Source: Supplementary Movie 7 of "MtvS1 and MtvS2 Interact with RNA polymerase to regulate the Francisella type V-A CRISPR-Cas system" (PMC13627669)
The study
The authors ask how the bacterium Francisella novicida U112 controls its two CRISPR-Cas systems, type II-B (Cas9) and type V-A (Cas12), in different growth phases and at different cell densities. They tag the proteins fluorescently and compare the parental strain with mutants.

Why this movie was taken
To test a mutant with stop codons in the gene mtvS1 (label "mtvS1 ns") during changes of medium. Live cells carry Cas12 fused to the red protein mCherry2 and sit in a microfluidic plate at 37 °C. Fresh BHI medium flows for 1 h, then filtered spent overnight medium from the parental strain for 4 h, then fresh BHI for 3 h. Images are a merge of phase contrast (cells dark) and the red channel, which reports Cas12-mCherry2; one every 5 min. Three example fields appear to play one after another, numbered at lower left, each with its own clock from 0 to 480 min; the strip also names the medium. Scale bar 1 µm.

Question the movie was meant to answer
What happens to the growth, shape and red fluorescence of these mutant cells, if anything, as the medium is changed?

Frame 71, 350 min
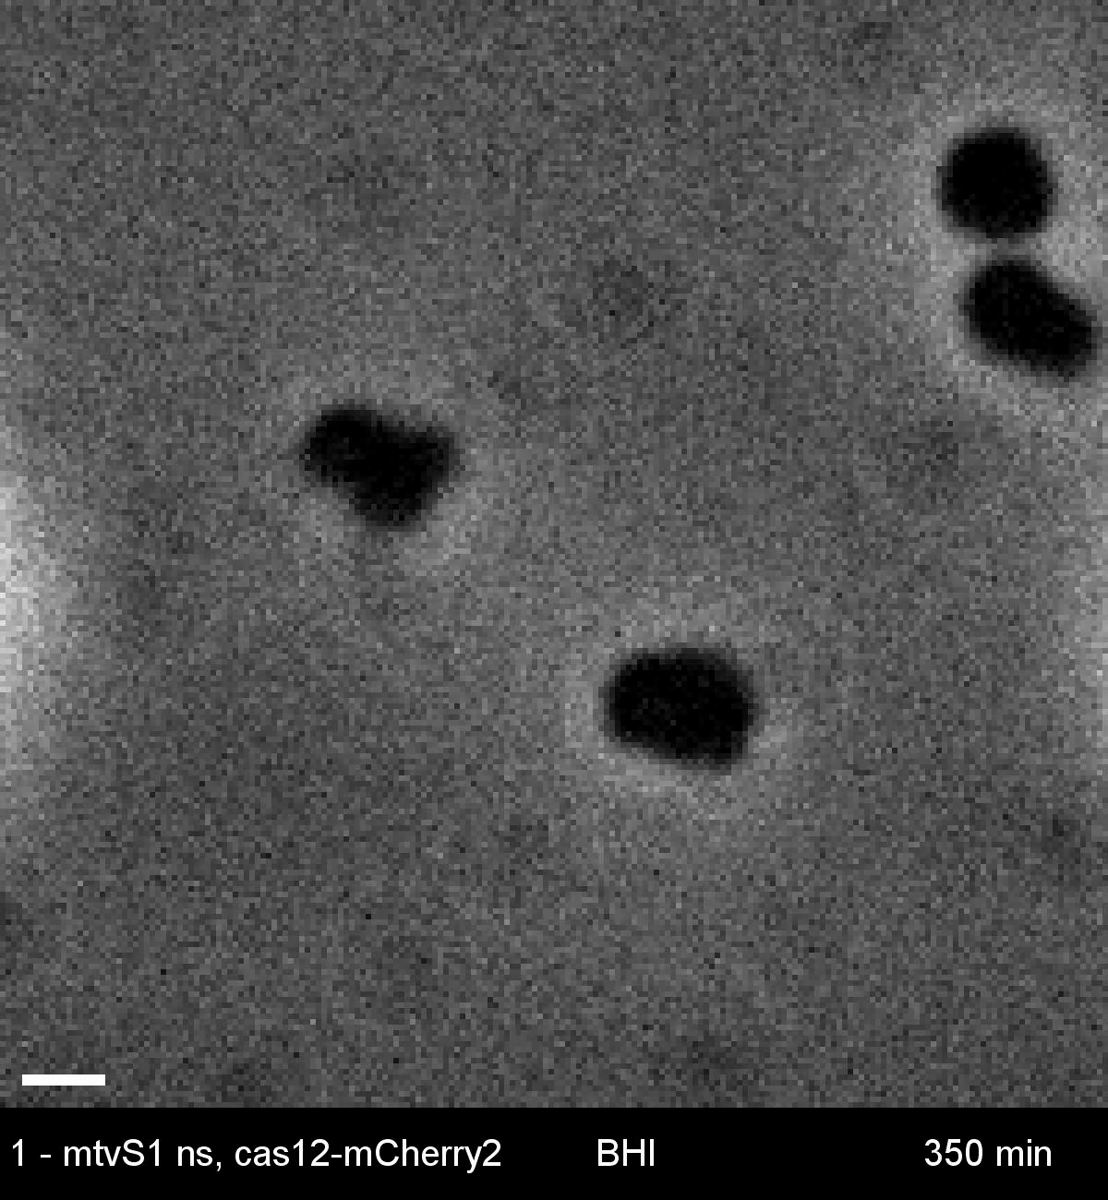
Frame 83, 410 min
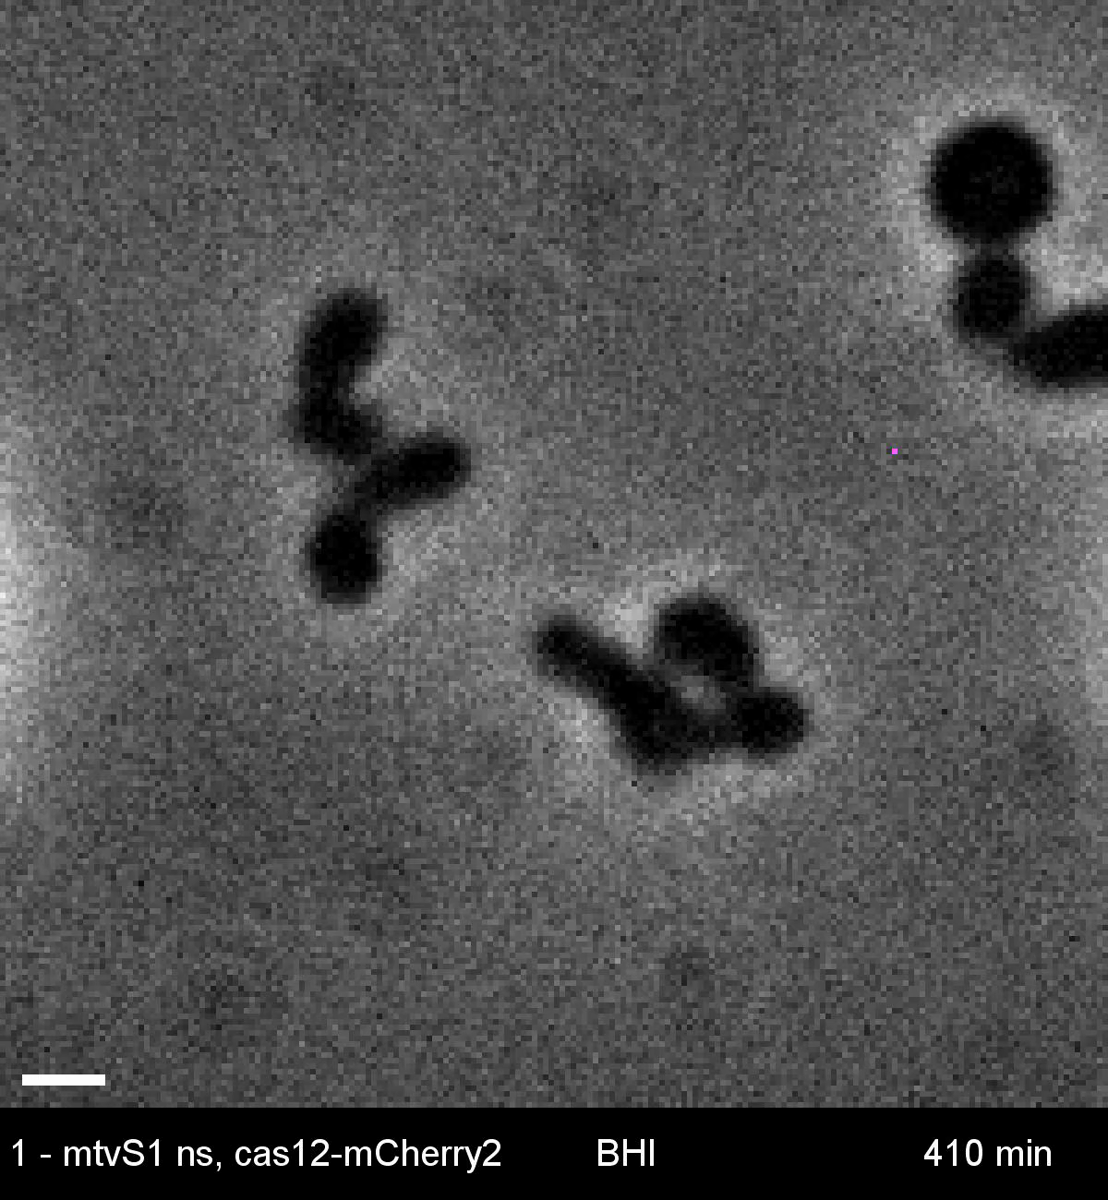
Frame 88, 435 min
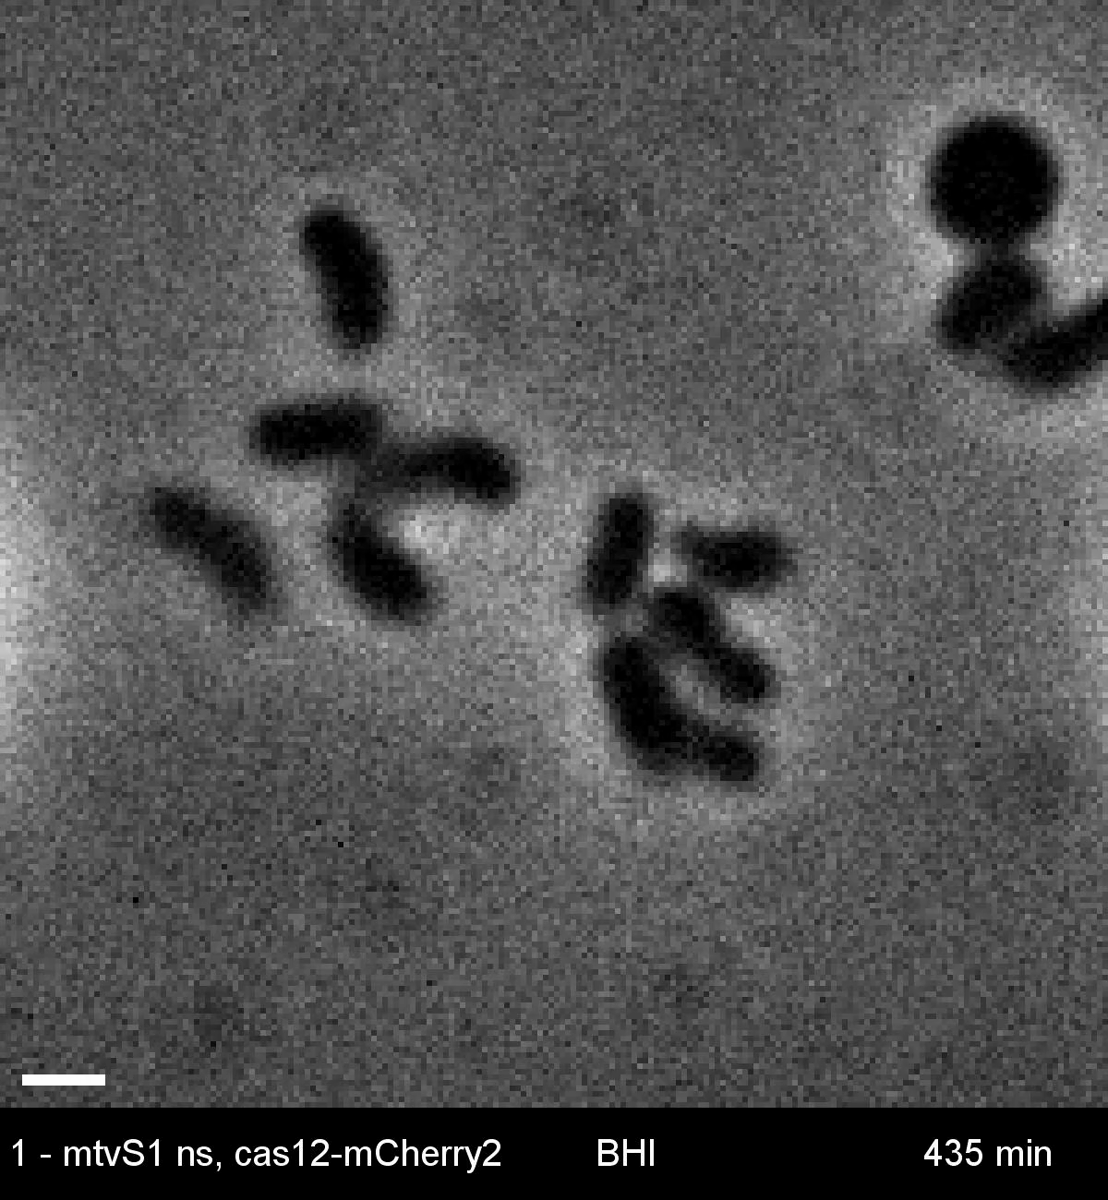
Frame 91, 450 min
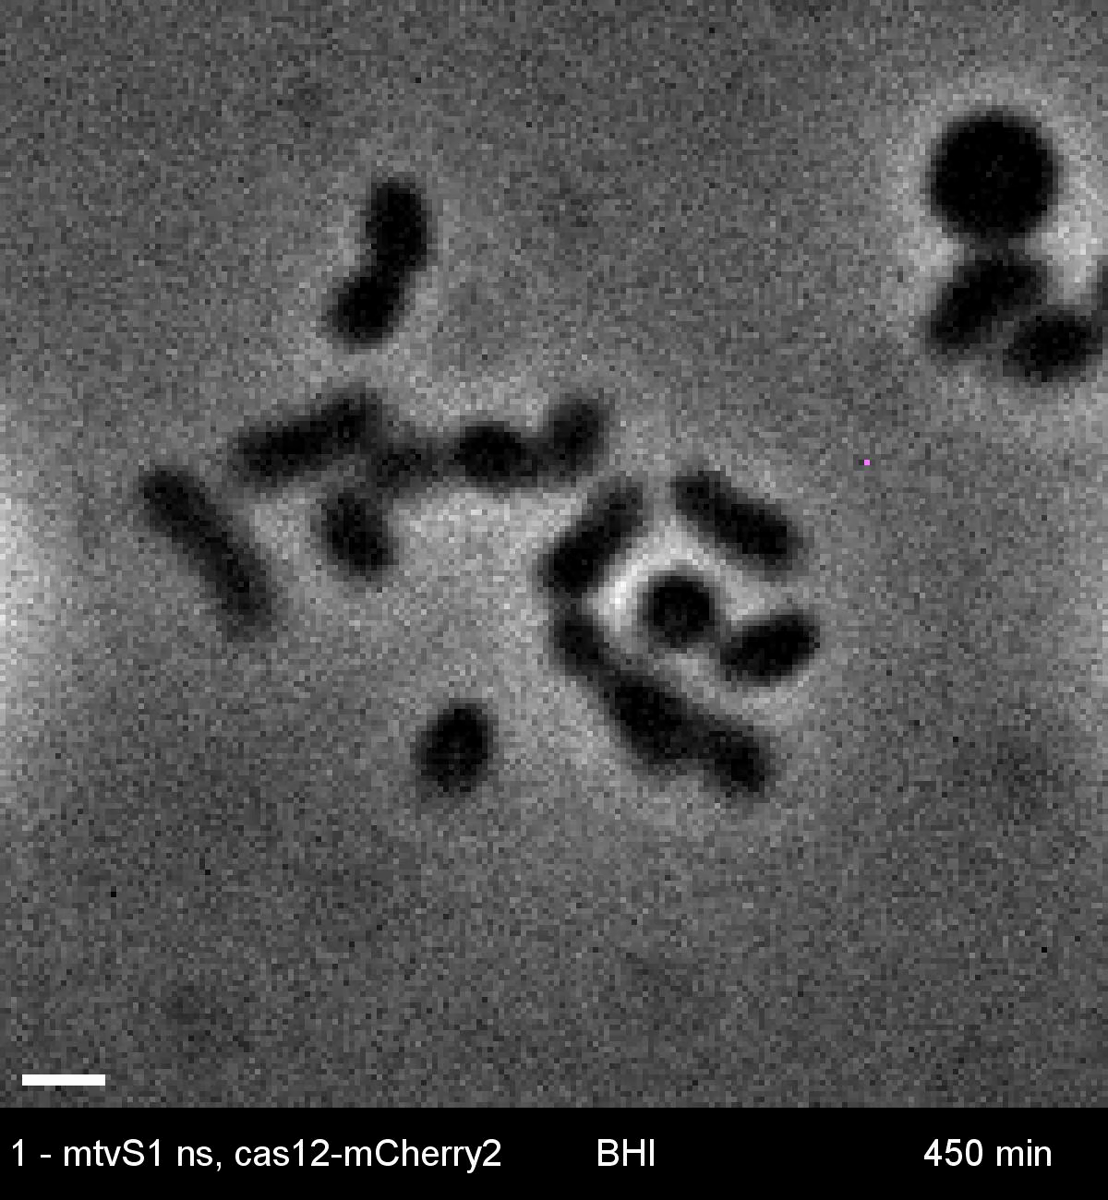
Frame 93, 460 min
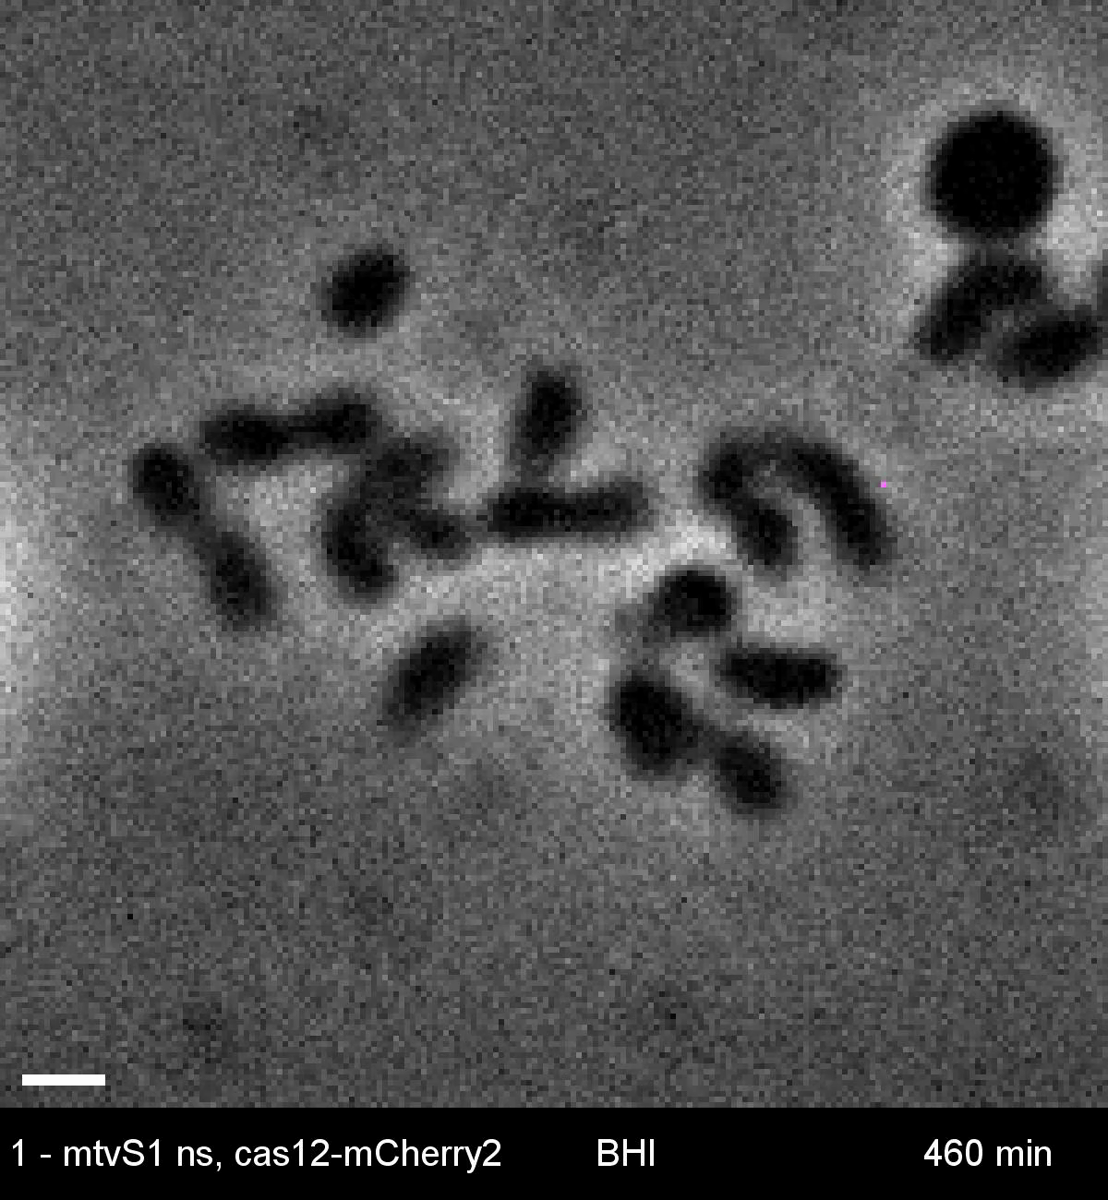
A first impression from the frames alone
Larger round cells seem to make more lobes when growth restarts, small ones a single axis. Seen: field 1's cell of about 1.3-1.4 µm becomes three-lobed and the larger oval becomes multi-lobed. Field 2's upper sphere, about 1.2 µm, becomes a two-lobed waisted body. Field 3's sister of about 1.07 µm first elongates as one rod with one off-centre furrow. Inference: the number of growth or division sites may scale with cell size or with the number of chromosome copies kept through arrest. The large oval in field 1 was a cell whose division had aborted, so it may carry extra genome copies. Few cells support this.

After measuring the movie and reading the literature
Waking round bacteria branch, with weak size link
When fresh medium wakes round, arrested Francisella cells, 7 of 21 followed cells sprouted three or more lobes and 14 of 21 stretched along one axis; the four largest all branched, but small cells branched too, and a real link to size is not established.

Francisella cells that rounded up in spent medium must rebuild a rod when fresh medium returns. The reader saw large round cells become lobed while a small one elongated along one axis, and suggested that axis number scales with size or chromosome copies. The tests available here do not establish that, and the chromosome part cannot be tested because no DNA is labelled.

The named shapes are real. In Movie 7 a round cell of 1.29 µm becomes three-lobed and an oval of 1.36 µm multi-lobed; a 1.13 µm sphere becomes a waisted pair and a 1.06 µm sphere one rod. In field 1 lobes grow smoothly and separate into rods, so overlap or focus does not explain them.

Counting every cell weakens the trend. In the same movie a 1.19 µm daughter makes one bent rod, and a 1.02 µm daughter seems to make about four arms, though blurred. In Movie 5 the order reverses: a 0.98 µm cell branches while its 1.16 µm sister makes a rod, and four cousins of 0.91-0.95 µm give three rods and one triangle. Movie 6 agrees with the reader: its two branched cells are its largest. Branching in Movies 5 and 6 also shows that the mtvS1 mutation is not needed.

Over 21 recovering cells, 7 branched (median 1.28 µm) and 14 did not (1.09 µm): AUC 0.70, p=0.15. Other scorings give p 0.05-0.15, and stratifying by movie 0.010-0.077. Without the two cells that prompted the idea, p is 0.20-0.62. All 4 cells at or above 1.28 µm branch, against 3 of 17 below, but I chose that cutoff afterwards and two of the four prompted the idea. A shape measure in 16 near-round cells shows no correlation (rho 0.09), though it fails to separate the field 1 cells from a rod, so it is weak evidence. My scoring was not blind and the images are 2D.

Division history is confounded with size. The two field 1 cells were undivided at the switch and one Movie 6 brancher was a two-lobed cell that rounded up, yet the Movie 5 branchers were ordinary daughters.

The paper says that cocci convert to rods; passages read say nothing of lobes or size, nor does Supplementary Fig. 4. Branched regrowth from spheres is known in Vibrio cholerae, and said there to be characteristic of E. coli and B. subtilis; rods also emerge from bulges in B. subtilis. What remains is a new species and trigger, plus an open size trend.

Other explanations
1. No dependence on size; axis number is chance and the striking cells were selected (about 35%). For: p=0.15 pooled, p up to 0.62 without index cells. Against: top four sizes all branch.
2. Extra genome copies from missed or failed division set lobe number (about 20%). For: both field 1 cells were undivided at the switch (one 2.31 µm long at frame 11; the other waisted at frames 11-12, then one body); the Movie 6 field 3 bottom cell was two-lobed at 150 min and rounded into one body before branching. Against: the two Movie 5 branchers were divided daughters like their rod-forming sisters. Untested: no DNA stain, and size is confounded with division history.
3. Residual ovalness picks a single axis. Initial aspect against aspect at 1.3x: rho 0.56, p=0.009, but partly built in because oval cells start elongated. Not separable.
4. mtvS1 mutation needed for branching: rejected; 4 branched cells have mtvS1 intact.
5. Overlap or focus artefact: rejected for field 1, where lobes grow progressively into separate rods; not excluded for field 2 lower-left.

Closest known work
PMC10602287 (opened, passages read), the nearest: Vibrio cholerae spheroplasts returning to growth bulge, branch at normal rod width, divide abnormally, then yield rods; a minority elongate then divide. It says bulges growing into branches are also characteristic of E. coli and B. subtilis. Same: round to branched to rods, with cell-to-cell variety. Differs: arabinose-induced, another genus; passages read gave no test of branch number against starting size. Left as new here: only the species, the trigger (spent medium) and an unproven size trend.
PMC5854468 (opened): round B. subtilis regenerate rods locally from small bulges; an ovoid near-rod cell elongates directly. Differs: genetic depletion; no lobe-by-size test in passages read.
PMC6463199 (abstract only): giant E. coli protoplasts regain rod form.
PMC4601790 (abstract only): Min oscillations become irregular in wide, flattened E. coli; a possible mechanism.

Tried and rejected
- Strict ordering by size: rejected by Movie 5 field 1 and the left-out Movie 7 cells.
- mtvS1-specific effect: rejected by Movies 5 and 6.
- Aspect ratio at 1.3x as unsupervised test: null (rho 0.09), but fails its positive control for the field 1 index cells, so not counted as disproof. The 1.6x values are unreliable for touching or edge cells.
- First tracking script ran out of memory; redone at half resolution.
- Rod size at medium change as predictor: the automatic split breaks single rods, so not tested.
- Movie 6 cells TR and BR never became round; left out of near-round tests.
- Four measured cells that did not recover (1.05, 1.10, 1.22, 1.23 µm) were left out of the lobe comparison (an earlier draft said five); the non-recovering lower pair in Movie 7 field 2 and corner cells in field 3 were not measured. This selection could bias the comparison.

